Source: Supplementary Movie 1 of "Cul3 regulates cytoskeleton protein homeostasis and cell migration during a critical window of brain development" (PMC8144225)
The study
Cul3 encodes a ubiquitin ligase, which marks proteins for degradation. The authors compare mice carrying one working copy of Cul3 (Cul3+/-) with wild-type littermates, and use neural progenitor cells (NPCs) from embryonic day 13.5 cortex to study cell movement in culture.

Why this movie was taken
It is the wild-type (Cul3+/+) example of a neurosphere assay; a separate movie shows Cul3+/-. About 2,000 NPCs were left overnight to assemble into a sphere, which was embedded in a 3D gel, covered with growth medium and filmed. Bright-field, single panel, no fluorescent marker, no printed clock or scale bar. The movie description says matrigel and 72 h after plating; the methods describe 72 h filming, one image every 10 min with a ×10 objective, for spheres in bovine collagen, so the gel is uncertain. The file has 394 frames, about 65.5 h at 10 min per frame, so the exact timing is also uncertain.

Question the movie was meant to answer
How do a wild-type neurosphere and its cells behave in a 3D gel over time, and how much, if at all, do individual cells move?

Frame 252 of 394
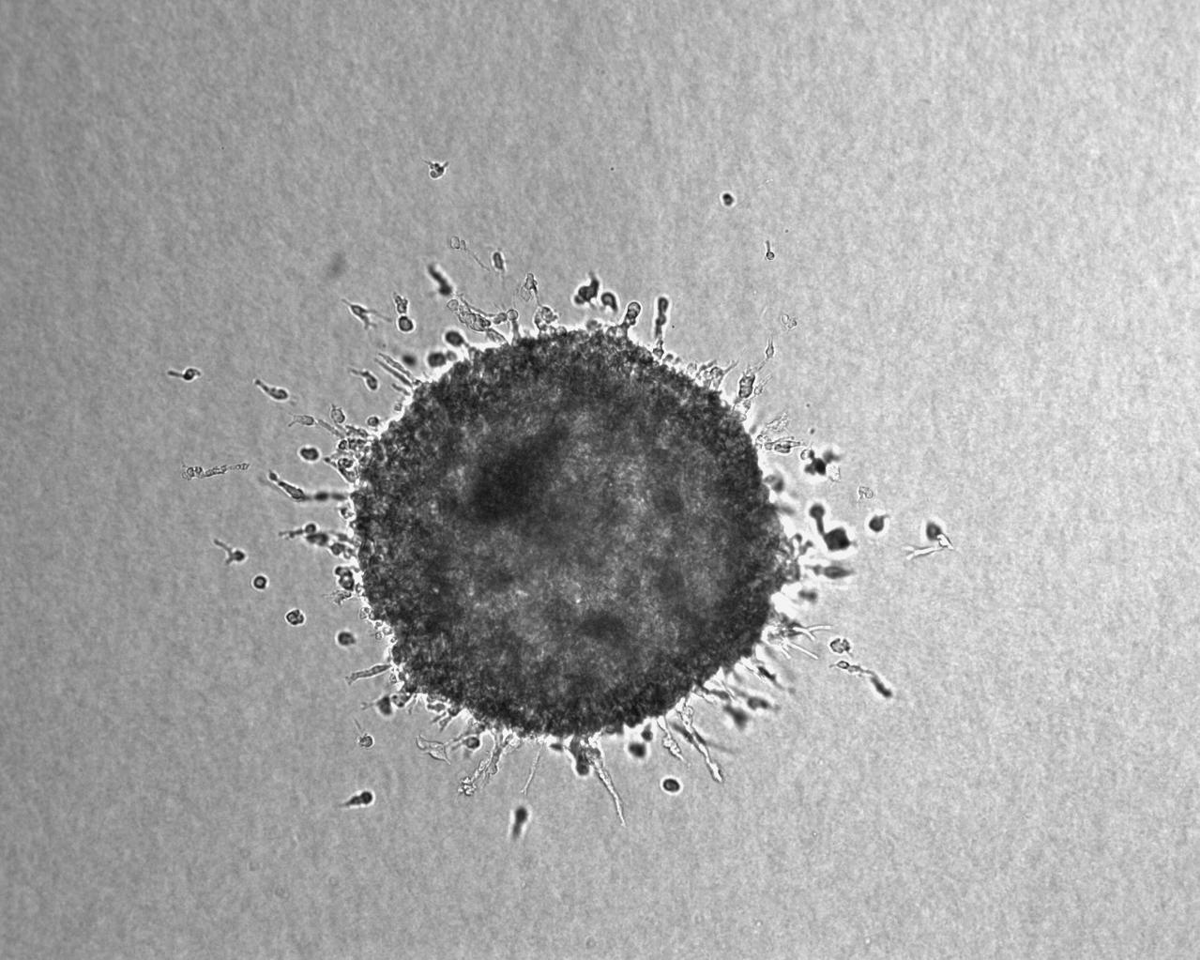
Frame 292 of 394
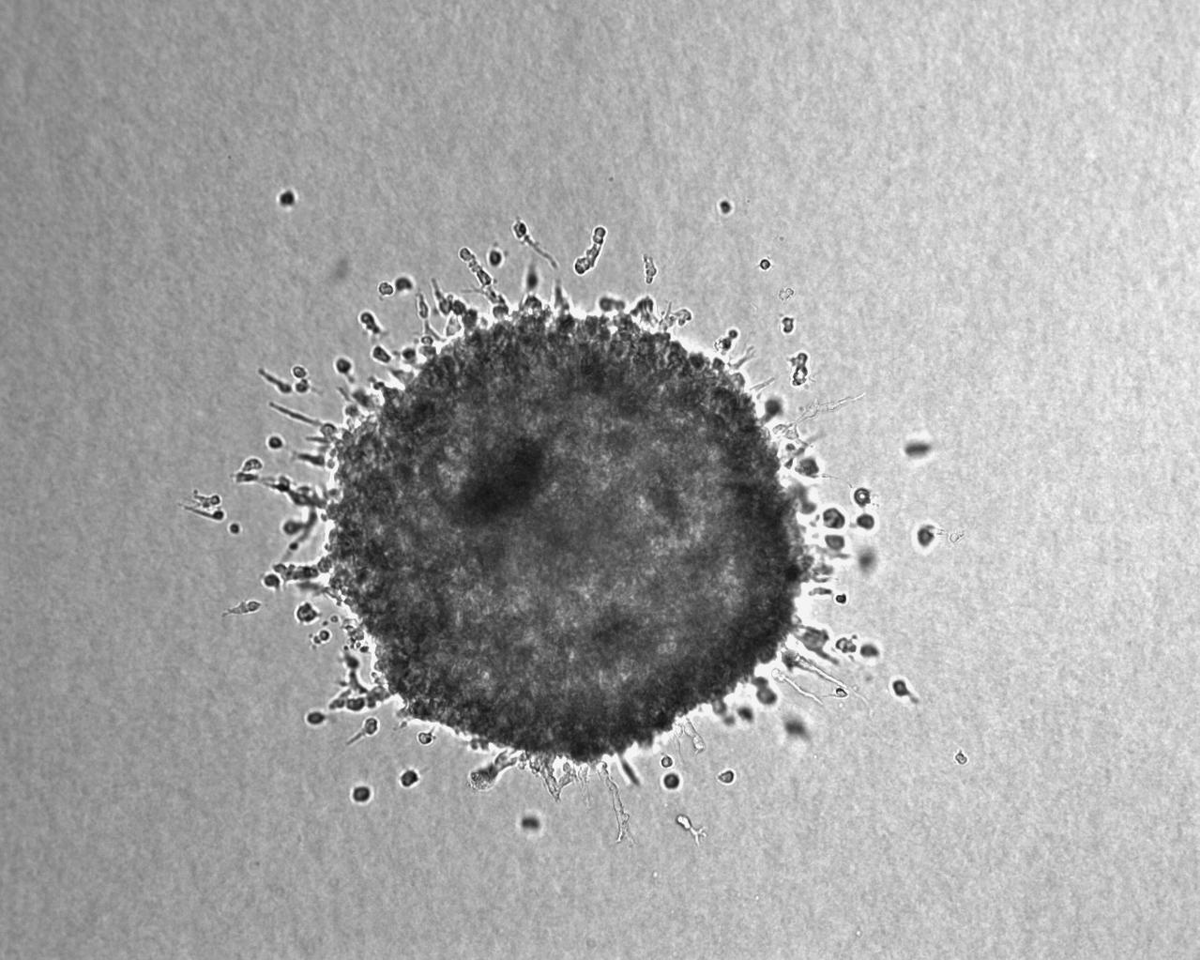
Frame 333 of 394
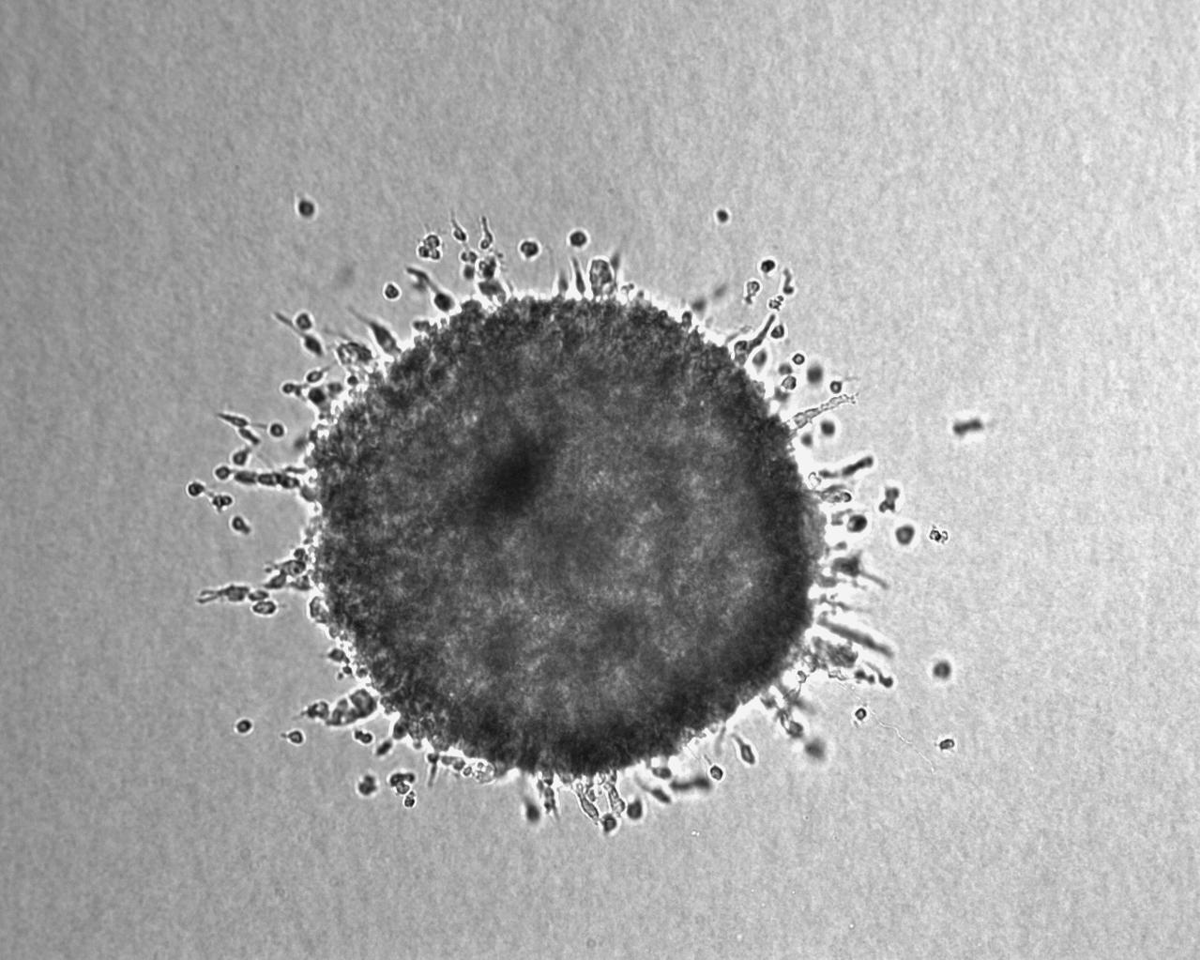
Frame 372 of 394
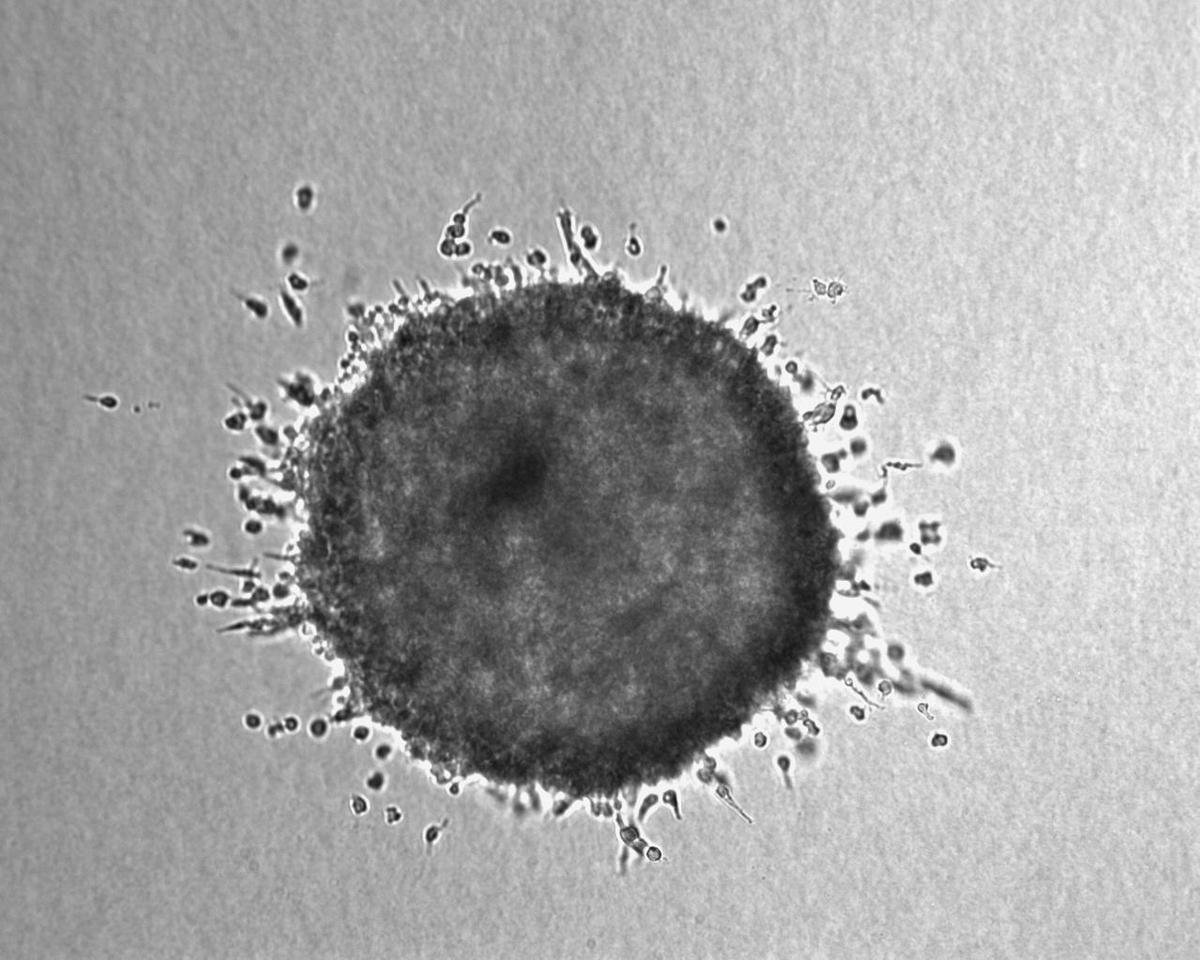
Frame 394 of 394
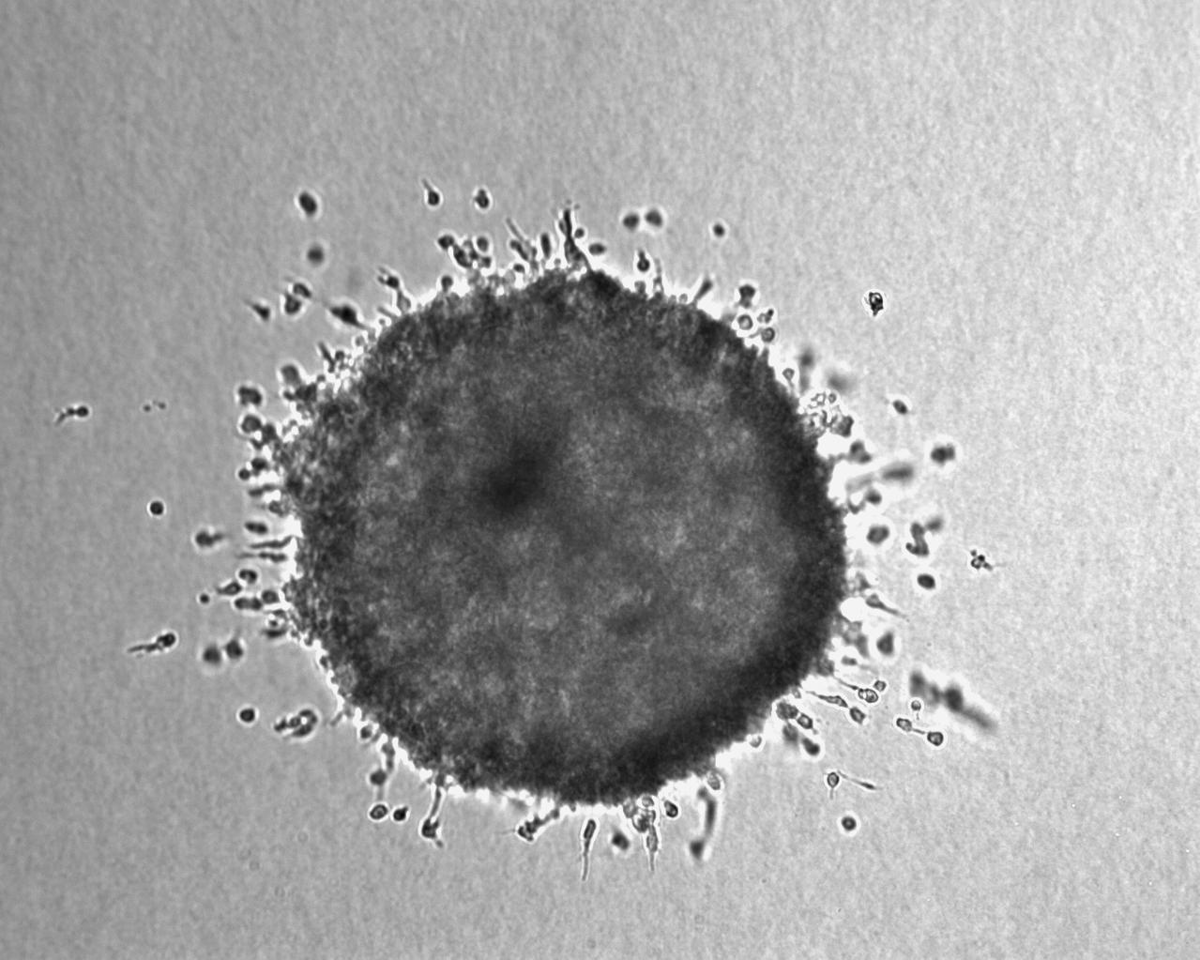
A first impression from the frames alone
Two interior landmarks barely separate while the rim expands, suggesting peripheral growth or spreading. The notes follow one dark patch, but a second, smaller one is visible from about frame 203 to the end. By rough reading of the close-ups, the distance between the two grows by only about 5-10% from frame 252 to 394, while the sphere widens by about 30%. Uniform division or uniform flattening throughout the aggregate should carry landmarks apart in proportion to the rim. Expansion therefore seems concentrated in the outer layers, through proliferation in an outer shell, outward crawling of rim cells, or both. Nutrient-limited growth near the surface is known in other spheroids; applying it here is inference. The patches are diffuse and could lie at a different depth from the rim, or be held at the top or bottom surface.

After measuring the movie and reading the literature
Sphere widens at edge while centre barely stretches
In two filmed balls of mouse brain progenitor cells, blurred marks near the centre hardly move apart as the ball widens, so in the image plane most of the stretching is in the outer part, while the surrounding gel is drawn inward.

First, what is missing: the movies have one focal plane, no labelled cells and no division marker. So neither the depth of the marks inside the sphere nor the cause of the widening could be tested.

A neurosphere expanding evenly should carry inner marks apart as fast as its edge advances. The first reader saw that two dark patches do not. That is right: from frame 252 the sphere widens by 30%, the patches separate by about 4-8%. Counting the pair in the Cul3+/- movie, 4 of 4 patches lag the rim; two do not move outward at all.

Four blurred patches are thin evidence, so I measured coarse texture across the interior, with one control stretched evenly and one not moved. Between 0.25 and 0.40 of the radius the real image behaves like the unmoved control. Further out it moves outward, but less than even stretching predicts, in 46 of 48 sector groups over the two spheres. It is a gradient, not a still core inside a thin shell. Individual blocks are noisy: about 70% fall below the even prediction, against 36-40% in the stretched control, and the first time window is near even in the outer ring. Motion before frame 200 was not measured.

The gel adds a second clue. At all 129 and 142 well-tracked points in the two movies it moves toward the sphere (frames 5-265), and a sphere-centred field fits better than zoom, while the rim moves out about 100 px. The inward motion is nearly absent in the first 55 frames, and late values are less certain. So the gel is not simply pushed aside. Edge cells probably pull on it; that traction, rather than division, drives the widening is inference. If the aggregate were a ball its volume would double in about 12-16 h in mid-movie, which looks fast for division alone, so outer flattening may contribute.

The main rival is that patches and texture lie above or below the rim's plane and do not follow the tissue. I give this about 28%.

The paper's figures for this experiment, Fig. 4g-j and Supplementary Fig. 6h, plot only cells leaving the sphere. Slow cores with fast radial edges are known in fibrosarcoma spheroids, edge-restricted division in gut neurospheres, and inward gel around expanding glioblastoma spheroids. What remains new is the cell type, in two spheres. A z-stack with sparse nuclear labels, gel beads and an EdU pulse would settle it.

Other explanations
(1) Patches and coarse texture are out-of-plane or surface-held features: about 28%. For: patches blur, stay near the original sphere radius (104 px), the small one fades, in both movies. Against: texture all round shows the same lag, though it too could be out of plane. Test needed: z-stack or sparse label; cannot be run.
(2) Flattening or settling, perhaps along the seam between the two collagen layers (Methods). Whole-body flattening should separate landmarks in proportion, disfavoured after frame 200; flattening of the outer part alone is compatible with the main reading. For: central transmission stays near 0.5 of background after frame 163 in both movies while width grows; a ball would double in volume in about 12 h (movie 1, frames 65-195) or 14-16 h (movie 2), fast for division alone (inference). Before frame 200 interior motion was not measured.
(3) Uniform expansion, about 8%: the uniform control recovers close to the expected shift, the real data do not, in 46 of 48 sector groups.
(4) Drift, zoom or refocus, about 2%: sphere-centred field fits better in both movies. Against my reading: at the end near and far gel shifts are equal (40.1 vs 40.0 px in movie 1), and in movie 2 the convergence point at frame 385 (631, 490) is nearer the image centre than the sphere centre.
(5) Cells mixing in the core while patches persist as regions: not testable, fine texture is lost in one frame.

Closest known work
Nearest: PMC4791242 (opened): fibrosarcoma spheroids in collagen; slow unpolarised core, fast radial persistent periphery, matrix contraction, enlargement mostly by peripheral invasion. Same: core-to-edge gradient in a gel. Differs: tumour cells, labelled single-cell tracking.
PMC3553067 (opened): mouse gut neurospheres; short BrdU pulses label only near the periphery, and cells later move inward. Same: peripheral growth in neurospheres. Differs: suspension, sections, no displacement map.
PMC11069407 (opened): glioblastoma spheroids expand while collagen moves inward. Same: opposite motions. Differs: tumour cells, drug-induced, before migration.
PMC7192581 (opened): inward collagen deformation around tumour spheroids by bright-field image correlation. Differs: interior not analysed in the passages read.
PMC7455028 (opened): model of rim-localised proliferation in tumour spheroids.
Left as new: only the cell type (cortical NPC spheres, n = 2) and showing interior lag and inward gel in the same bright-field movie.

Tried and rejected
Fine-scale PIV inside the sphere failed: texture is lost in one frame although a synthetic dilation was recovered. A first PIV script gave no output. Zoom-plus-shift model of gel motion rejected in both movies. Gel motion is not constant: by frame 55 only 75% and 57% of points were inward and far-field motion was about zero, and only 92 of 144 and 96 of 148 points stayed tracked to frame 385, so late values are weaker. The bin nearest the rim (200-260 px) has small shifts (9 and 12 px, 3 and 11 points) because the rim overran it. Genotype difference: none claimed, n = 1 each. True volume cannot be measured from one plane. The constant-width dark rim (51-65 px) was not used, as it may be optical.

